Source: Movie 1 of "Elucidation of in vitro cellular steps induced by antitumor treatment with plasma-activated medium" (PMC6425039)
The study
The authors expose cell culture medium to a low-temperature helium plasma jet for 120 s to make plasma-activated medium (PAM), immerse 3D spheroids of human colorectal carcinoma HCT-116 cells in it, and examine how the cells respond over time.

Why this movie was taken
It is a live follow-up of plasma membrane integrity. A spheroid (grown 5 days from 500 seeded cells) is kept in PAM with 1 µM propidium iodide and imaged in an IncuCyte ZOOM live-cell system. Propidium iodide (red) does not cross intact plasma membranes; it becomes highly fluorescent when it enters cells with defective membranes and binds DNA. The grey image is transmitted light. Single panel, no control alongside. One image every 30 min; the printed clock runs from 0:00 to 22:30 (h:min) in the usable frames. The exact delay between adding PAM and the first frame is not stated. Scale bar 100 µm; field 0.69 x 0.69 mm.

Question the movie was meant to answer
Does propidium iodide enter the cells of a spheroid kept in PAM, and if so, when and where?

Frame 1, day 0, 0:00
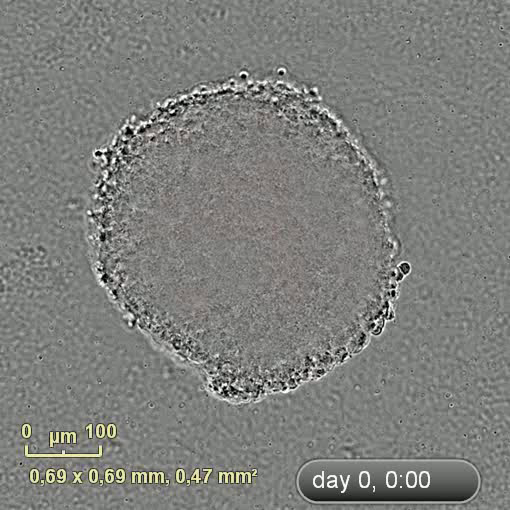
The HCT-116 cells form a compact ball about 405 by 430 µm across, held together by cell-cell adhesion and matrix. In spheroids of this kind, cells near the surface get the most oxygen and nutrients and divide most, while deeper cells are more quiescent. In closely related HCT-116-GFP spheroids a stained necrotic core appeared only after about 8 days of culture (PMC6527570), so the core of this 5-day spheroid is probably still alive. The surface meets the medium first. PAM carries long-lived plasma products, in other studies mainly hydrogen peroxide (about 1 mM after 120 s of jet exposure in PMC4761900) with nitrite and nitrate, which can oxidise thiols and lipids, drain antioxidant defences, damage DNA and exhaust ATP. The experiment asks whether that stress ends in membrane rupture: propidium iodide stays outside a cell until its membrane fails, then lights up on nucleic acid. It therefore reports loss of the barrier, but not which death pathway led there.

At clock zero most cells still appear to exclude the dye. The rim cells are packed into a nearly continuous border with a small lobe on one side, only a few rounded cells sit loosely on the surface, and no bright stained nuclei stand out. The interior carries only a very faint, diffuse signal, which could be a few scattered dead cells or simply background through the thick tissue. PAM contact began at an unstated time earlier, so this is not strictly an untreated baseline.

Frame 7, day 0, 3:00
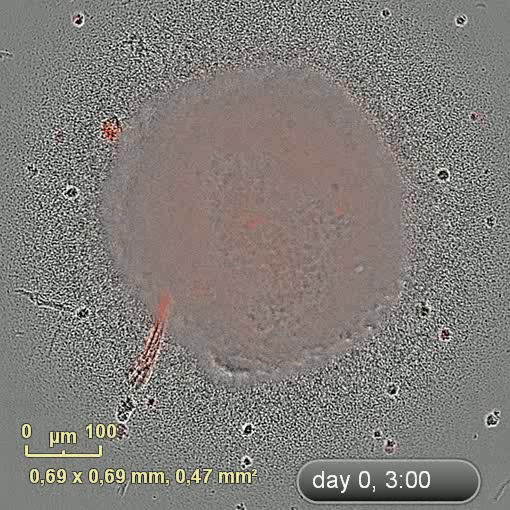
The spheroid is probably beginning to admit propidium iodide, but where is still unclear. A weak diffuse signal rises across the whole mass from 0:30 to 2:00. At 1:30 and 2:00 it is lower over the middle than in a broad ring around it, which would fit oxidants damaging outer layers first. That darker middle, however, coincides with patches where the grainy underside comes into focus, and by 3:00 the middle has filled in and is slightly the brightest part, fading toward the rim. A ball is thickest there, so summed weak signal or background from all depths explains the 3:00 pattern as well as any layer does. The haze is not resolved into stained nuclei, and focus shifts over the same period, so neither the rate nor the depth of entry is certain.

A few separate stained spots near the centre, visible from 0:30, support some dead cells there, though they could lie on the spheroid's underside. The mass keeps its roughly 400 µm width, so adhesion still holds most cells together. Rounded bodies, a few faintly stained, become visible on the well floor around it and may be shed cells or fragments; the strongly stained fibre is drifting debris, and the fine surrounding grain may simply be well-bottom material coming into focus.

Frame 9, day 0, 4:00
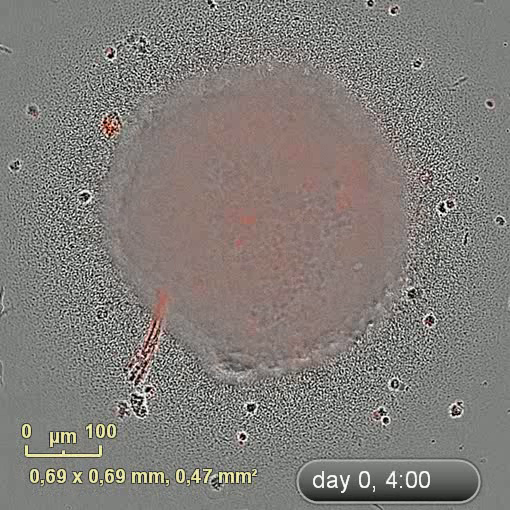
Membrane failure is probably becoming local: individual cells or small clusters are admitting propidium iodide instead of the whole mass brightening evenly. One stained spot between the centre and the rim enlarges from 3:00 through 3:30 to 4:00, and by 4:00 fainter patches appear in the upper part and near the lower edge. The central spots persist, as expected for dye bound to nucleic acid in dead cells. Such scatter would fit neighbours differing in antioxidant reserve, ATP supply or cell-cycle state, so some reach rupture sooner. Compression blurs the patches, so cells cannot be counted.

The outermost band remains paler than the tissue inside it, so there is no sign yet of a front entering from the surface. Its cells may still exclude the dye, although the thinner tissue there would also give less summed signal. The rim looks rougher, possibly from early loosening or blebbing, but focus also shifts. The spheroid keeps its width, so most cells still adhere.

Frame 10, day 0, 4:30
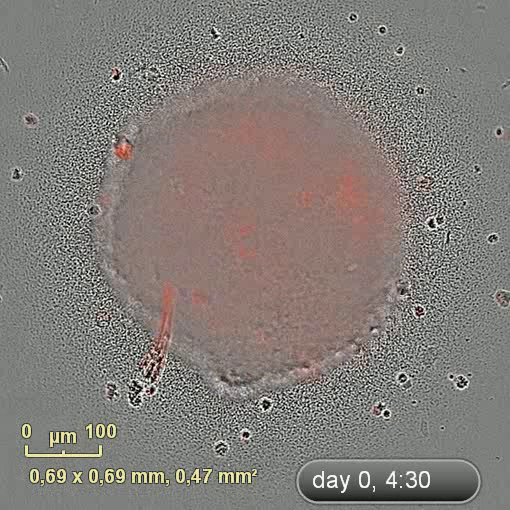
More cells are probably losing their membrane barrier, still in scattered groups rather than as one advancing front. The cluster between the centre and the rim takes up more propidium iodide and spreads over a wider area than at 4:00, its fainter neighbour toward the centre strengthens, and the upper patches become easier to see. A spot on the opposite flank, barely visible before, also sharpens. Dye bound to nucleic acid stays in dead cells, so new ruptures should add to the signal, although focus and compression still prevent cell counts.

Staining now reaches the surface beside the lower lobe, so the outer band is not uniformly spared as I suggested; most of it still looks pale. A stained clump now overlaps the opposite edge, but it lay just outside at 4:00 and probably is not a newly dying rim cell. The spheroid keeps its width, so adhesion still holds the mass together despite local membrane failure.

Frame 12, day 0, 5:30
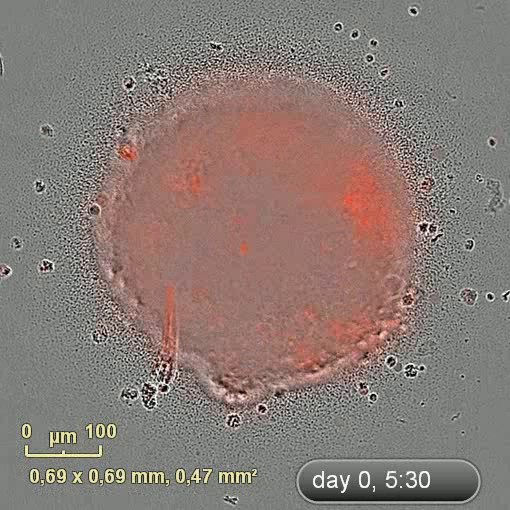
More HCT-116 cells are losing their membrane barrier, and the losses are now concentrated in the outer half of the spheroid. By 5:00 the flank cluster has taken up much more propidium iodide and a group on the opposite upper side has appeared; by 5:30 the flank cluster is a broad continuous patch, and several new spots lie just inside the lower rim. The middle stays comparatively unstained, so an outside-in order now gains support, but as uneven foci rather than a smooth front. Greater oxidant exposure near the surface could explain this, although signal from deep cells is also harder to see.

Rim cells beside the new lower foci look rounded and bumpy, and a clear bubble-like profile nearly 30 µm wide bulges nearby by 5:00 and sharpens by 5:30. This suggests loosening or blebbing, probably as ATP loss and oxidation weaken the cortex and adhesions, though sharper focus contributes. Loose rounded bodies, mostly unstained or weakly stained, crowd the well floor around the spheroid, clearly more of them than at 4:30. Most of those that can be followed drift toward the spheroid, about 10 µm in half an hour, perhaps down a curved well floor. They may be shed cells or fragments, but their inward drift means their number does not measure fresh shedding. The mass remains intact.

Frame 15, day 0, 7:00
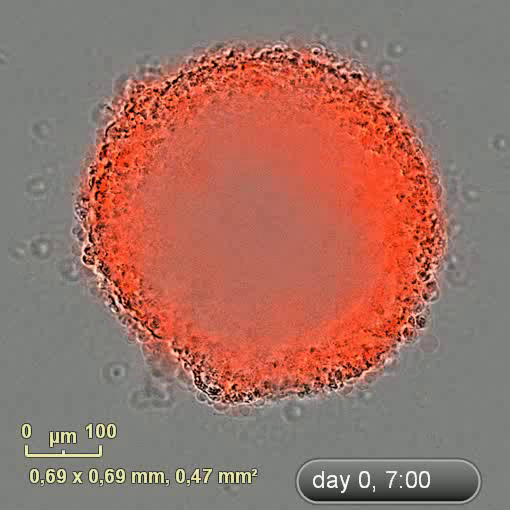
Membrane failure is now spreading through the outer layers of the spheroid, turning separate foci into a nearly complete shell of permeable cells. Focus jumps to a higher plane between 5:30 and 6:00, so the ring's sudden appearance cannot be timed. From 6:00 to 7:00 focus looks similar, yet propidium iodide rises strongly: the earlier flank patch and lower rim lead, then staining fills in around the circumference and extends inward. Such a delayed, near-collective loss suggests that many outer cells reach a common limit, perhaps exhausted ATP or antioxidants, well after the initial oxidant exposure.

The rim cells are also coming apart into rounded, granular bodies, and the spheroid widens from about 460 to 490 µm over that hour, probably by loosening and swelling. My idea that the pale outer band still excluded dye no longer holds. The centre stays paler; its cells may be intact, but limited dye penetration or light loss in thick tissue could also hide damage.

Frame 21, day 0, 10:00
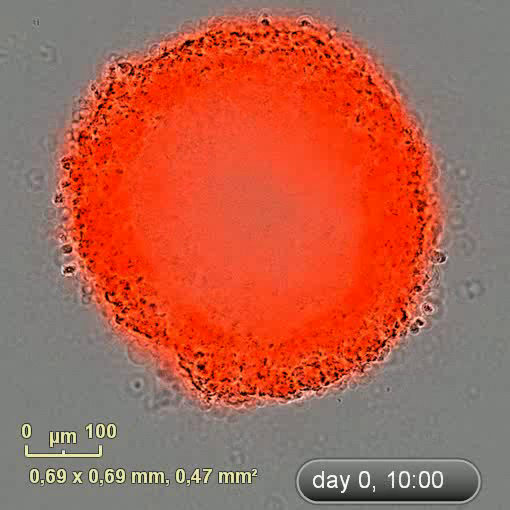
Membrane failure has become general in the outer tissue, and the strong signal is extending inward. By 8:00 the flank that lagged at 7:00 has taken up propidium iodide, completing the shell. From 8:30 to 10:00 the shell brightens and thickens, while the pale centre shrinks to a faint patch; the centre itself brightens throughout, only more slowly. Outer tissue reached half its final signal near 6:20, the centre near 7:40. Deeper cells are probably rupturing later because outer layers consume oxidants first, although slower dye diffusion inward would give the same order. The central rise could also come from stained cells above and below the core, so core death is not proven. Already permeable cells may still be binding dye, so brightness does not count new deaths.

The spheroid widens again, from about 490 to 515 µm, quickly at first and hardly at all after 9:30. This probably reflects loosening and osmotic swelling after ion pumps fail. A smooth blister about 35 µm wide bulges from the flank near the lower lobe, recognisable by 9:00; it is probably a fluid-filled membrane bleb, though the glow of the shell hides whether it is stained. Rounded cells cling to the rim, but the mass stays together, so matrix and remaining contacts outlast the membranes. The continuing three-hour rise makes my "near-collective" loss look more gradual and depth-dependent.

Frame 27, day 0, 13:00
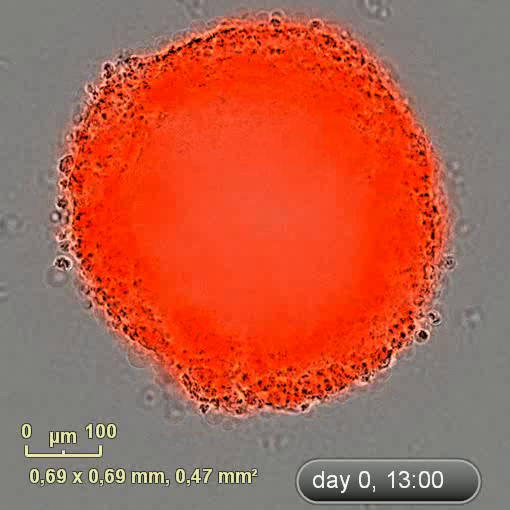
The spheroid's last relatively unstained region, its centre, fills with propidium iodide signal, so membrane failure probably now extends through most of its depth. The faint patch that remained at 10:00 shrinks over the next hour and is hard to see by about 11:30 to 12:00; the centre then brightens only slightly, to nearly nine-tenths of its surroundings by 13:00. The order still fits deeper cells reaching rupture last, whether from later oxidant exposure or from failing energy and antioxidant supply, but slow dye diffusion and stained cells above and below the core remain alternatives. The shell looks close to display saturation, so further uptake there would be hidden.

Swelling has nearly stopped: the width stays near 515 µm while the centre is still filling, as expected if the permeable outer cells can no longer hold an osmotic gradient. Rim tissue becomes more clearly dotted with compact dark bodies, probably shrunken or condensed dead cells, though focus varies. The smooth blister near the lower lobe persists, still just over 30 µm wide. A pair of rounded cells stays attached to the lower flank throughout, so matrix and residual contacts still prevent wholesale shedding. These loose cells look weakly stained, which leaves their membrane state uncertain.

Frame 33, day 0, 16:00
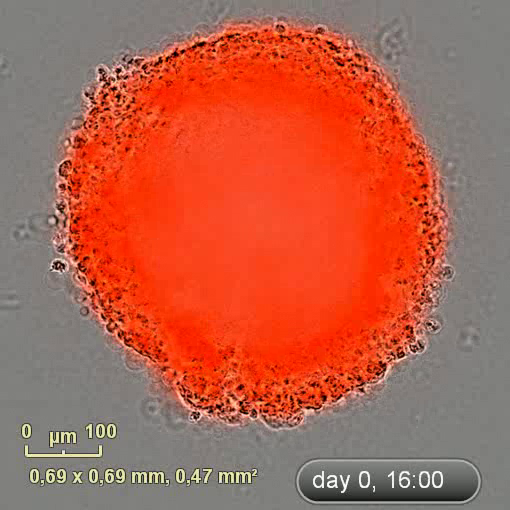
The HCT-116 spheroid appears to have reached a late plateau: nearly all the tissue that can be judged is already permeable, and no new region takes up propidium iodide over these three hours. The centre and shell stay at nearly the same strong signal, as expected if the dye remains bound to nucleic acid in dead cells. Near saturation, however, a slow further rise would be hidden, so the plateau does not prove that every cell has died.

Swelling adds little, with the width still about 510 to 520 µm, which supports a lost osmotic gradient. The surface continues to loosen slightly: a pale, rounded bulge becomes clearer on the lower rim by 15:30 to 16:00, perhaps a swollen cell group or membrane bleb, though focus contributes. The outermost fringe also looks less stained, possibly from leaked or degraded nucleic acid, or just from focus. The paired cells on the lower flank remain attached, so matrix and residual contacts still hold the dead mass together.

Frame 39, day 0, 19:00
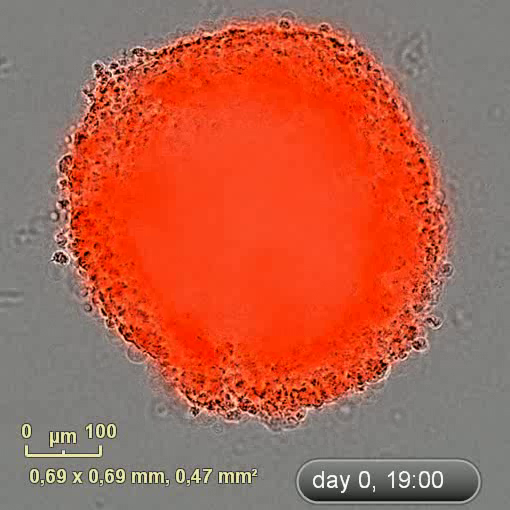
The spheroid stays in its late plateau, with no sign of recovery or of a surviving region: propidium iodide remains strong through shell and centre for these three hours, and its pattern hardly changes. Dye held on nucleic acid in dead cells would give this stability, although near-saturation still hides small gains or losses. Steady width, about 510 to 515 µm, suggests that osmotic swelling has ended.

The surface is almost unchanged too. The smooth, clear blister near the lower lobe persists, now sharper and about 25 to 30 µm across, slightly smaller than at 13:00, though the sharper focus could account for that. It lacks visible stain, so it is probably a fluid-filled membrane bleb detached from its cortex rather than a nucleus-containing cell; its survival for hours fits a passive membrane bag, because a bleb in a living cell is usually drawn back within minutes by its actin cortex. The pale bulge on the lower rim is also still there at 19:00, so it is a lasting deformation of the rim and not just a passing effect of focus. The loose rim cells, including the lower-flank pair, stay attached, so the dead tissue is not visibly disintegrating.

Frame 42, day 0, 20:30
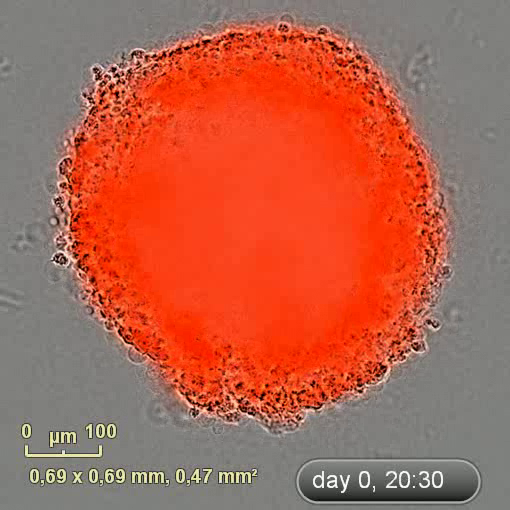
The dead spheroid stays in its plateau, with no visible biological change over these 90 minutes. Propidium iodide remains strong from shell to centre in the same pattern, and no cell group regains the ability to exclude it, as expected when the dye stays bound to nucleic acid behind failed membranes. The near-saturated signal would still hide slow gains or losses inside.

The spheroid also keeps its width of about 510 to 520 µm, so it neither swells nor collapses. The clear blister near the lower lobe and the paired cells on the lower flank persist, and small differences in how sharp the rim looks come and go with focus. Extracellular matrix and leftover cell contacts, which need no living metabolism to hold, probably keep the tissue together. Membrane failure in PAM has therefore not led to visible disintegration by 20:30, although the movie cannot show whether proteins and nucleic acids are slowly degrading within.

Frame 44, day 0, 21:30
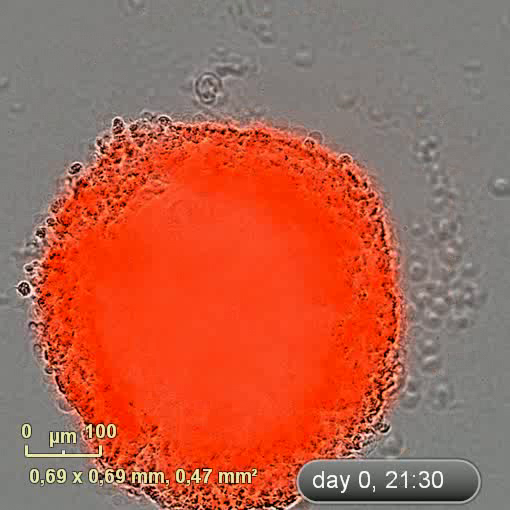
The dead spheroid is shifted and turned as one piece, so its matrix and residual contacts are strong enough to carry the whole mass. By 21:00 it and the nearby debris have moved together by about 115 µm without turning, which points to a change in the imaged field. Between 21:00 and 21:30 the spheroid also slides about 50 µm sideways and rotates by nearly 20 degrees: the projecting rim cells and the top surface cells all turn in the same direction, keeping their order. Such bulk motion is probably passive, from fluid or plate movement, not migration.

The slide uncovers a band of rounded bodies beside the flank. They look largely unstained, although defocus could hide weak signal. Loose bodies like these had gathered on the well floor around the spheroid by 5:30, before it widened by several tens of micrometres, so these are probably shed cells or fragments that had ended up under its overhanging edge, not a fresh burst of shedding. Blebs or cell ghosts with little nucleic acid remain possible. Propidium iodide still fills shell and centre, with no recovery; part of the lower edge has left the field.

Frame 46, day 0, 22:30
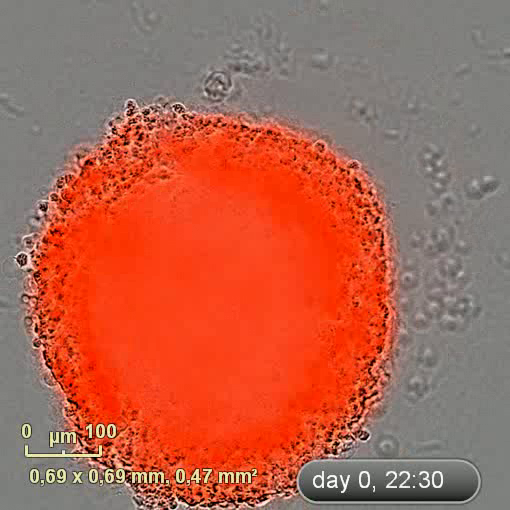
The dead spheroid is turned a little further, passively and as one body, by about 5 degrees before 22:00, and then stops. Its projecting rim cells keep their order, and the loose bodies beside it swing the same way by a smaller amount; after 22:00 only a small shift of the whole field is left. This fits a brief swirl of medium or plate movement that dies away, and since the dead cells have no intact membranes, active migration is very unlikely. One rounded cell on the upper flank blurs and is no longer distinct, so it may have rolled out of focus or come loose. The band of loose bodies does not clearly grow, and the width stays near 500 µm, so the handling breaks off little tissue.

Propidium iodide remains strong from shell to centre, with no recovery visible up to this last frame. The dye therefore did enter: in scattered foci first, then through the outer shell from about 5 to 8 hours, and into the centre by about 12. Without a control alongside, this movie alone cannot assign the death to PAM, nor identify its pathway.

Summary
The HCT-116 spheroid is a ball of adherent cells whose outer layers meet the PAM first. PAM's long-lived oxidants, in other studies mainly hydrogen peroxide with nitrite (PMC7140060), can drain antioxidants and ATP until the plasma membrane fails and propidium iodide reaches nucleic acid. At 0:00 most cells seem to exclude the dye. A diffuse rise by 2:00 is ambiguous, but from about 3:00 to 5:30 scattered foci take it up, increasingly in the outer half, while loose rounded bodies gather around the spheroid. Between 6:00 and 8:00 the foci merge into a permeable shell, and by about 12:00 the signal nearly fills the centre. The spheroid meanwhile widens from roughly 400–430 to about 515 µm, probably by loosening and osmotic swelling, most of it by 9:30; its rim turns granular and carries a long-lived blister. Staining and width then plateau, with no visible recovery. From 21:00 the spheroid is displaced and turned passively as one mass, so matrix and residual contacts apparently outlast the membranes.

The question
Yes, propidium iodide enters, and the movie shows this clearly: signal is faint at 0:00, patchy at 4:30 and strong almost throughout at 10:00. When and where are answered only partly. Foci come first (3:00–5:30), then the outer shell (6:00–8:00), then the centre (by about 12:00). The outer tissue reaches half its final signal near 6:20 and the centre near 7:40, but saturation makes these times approximate. The order agrees with related work on the same cell line: DNA damage in PAM was strongest in the outermost spheroid layers (PMC4761900), and dye uptake after plasma-activated saline peaked at the spheroid edges (PMC7140060). The focus jump between 5:30 and 6:00 blurs the shell's onset, the delay after adding PAM is unknown, and slow dye diffusion or out-of-focus stained cells could mimic inward spread. Near-saturation hides late changes and cells cannot be counted. Without a control, the movie cannot attribute the rupture to PAM or identify the death pathway.

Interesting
1. Rupture starts in scattered foci, hours before the shell fills. Neighbouring cells may differ in antioxidant or ATP reserve; the foci are fairly certain, the cause is a guess. Test with confocal imaging of redox and ATP sensors alongside a far-red dead-cell dye, with catalase-treated PAM and plain-medium controls. In earlier work catalase abolished PAM's DNA damage but not its growth inhibition (PMC4761900), so it may spare only part of the response.

2. The spheroid widens as its outer tissue becomes permeable, then nearly stops by about 10:00, when the shell is almost fully stained but the centre is still filling. Swelling may follow pump failure in the outer cells and end once their membranes are permeable. The widening is fairly certain, though focus affects the early widths; the mechanism is moderately likely, with loosening or flattening as alternatives. Test with 3D volume imaging and impermeant osmolytes such as dextran or PEG.

3. The dead mass turns as one body by more than 20 degrees and uncovers a band of rounded, apparently weakly stained bodies from 21:30. Similar bodies had drifted in around the spheroid by 5:30, so they are probably older shed cells or fragments that ended up under its edge. Cohesion is clear; the bodies' origin and identity are uncertain because they are defocused. In related experiments a rim of detached dead cells surrounded HCT-116 spheroids a day after plasma-activated saline (PMC6527570), so the small amount of visible shedding here is notable. Test with collagenase, E-cadherin and matrix staining, and collect the bodies for membrane and DNA staining.

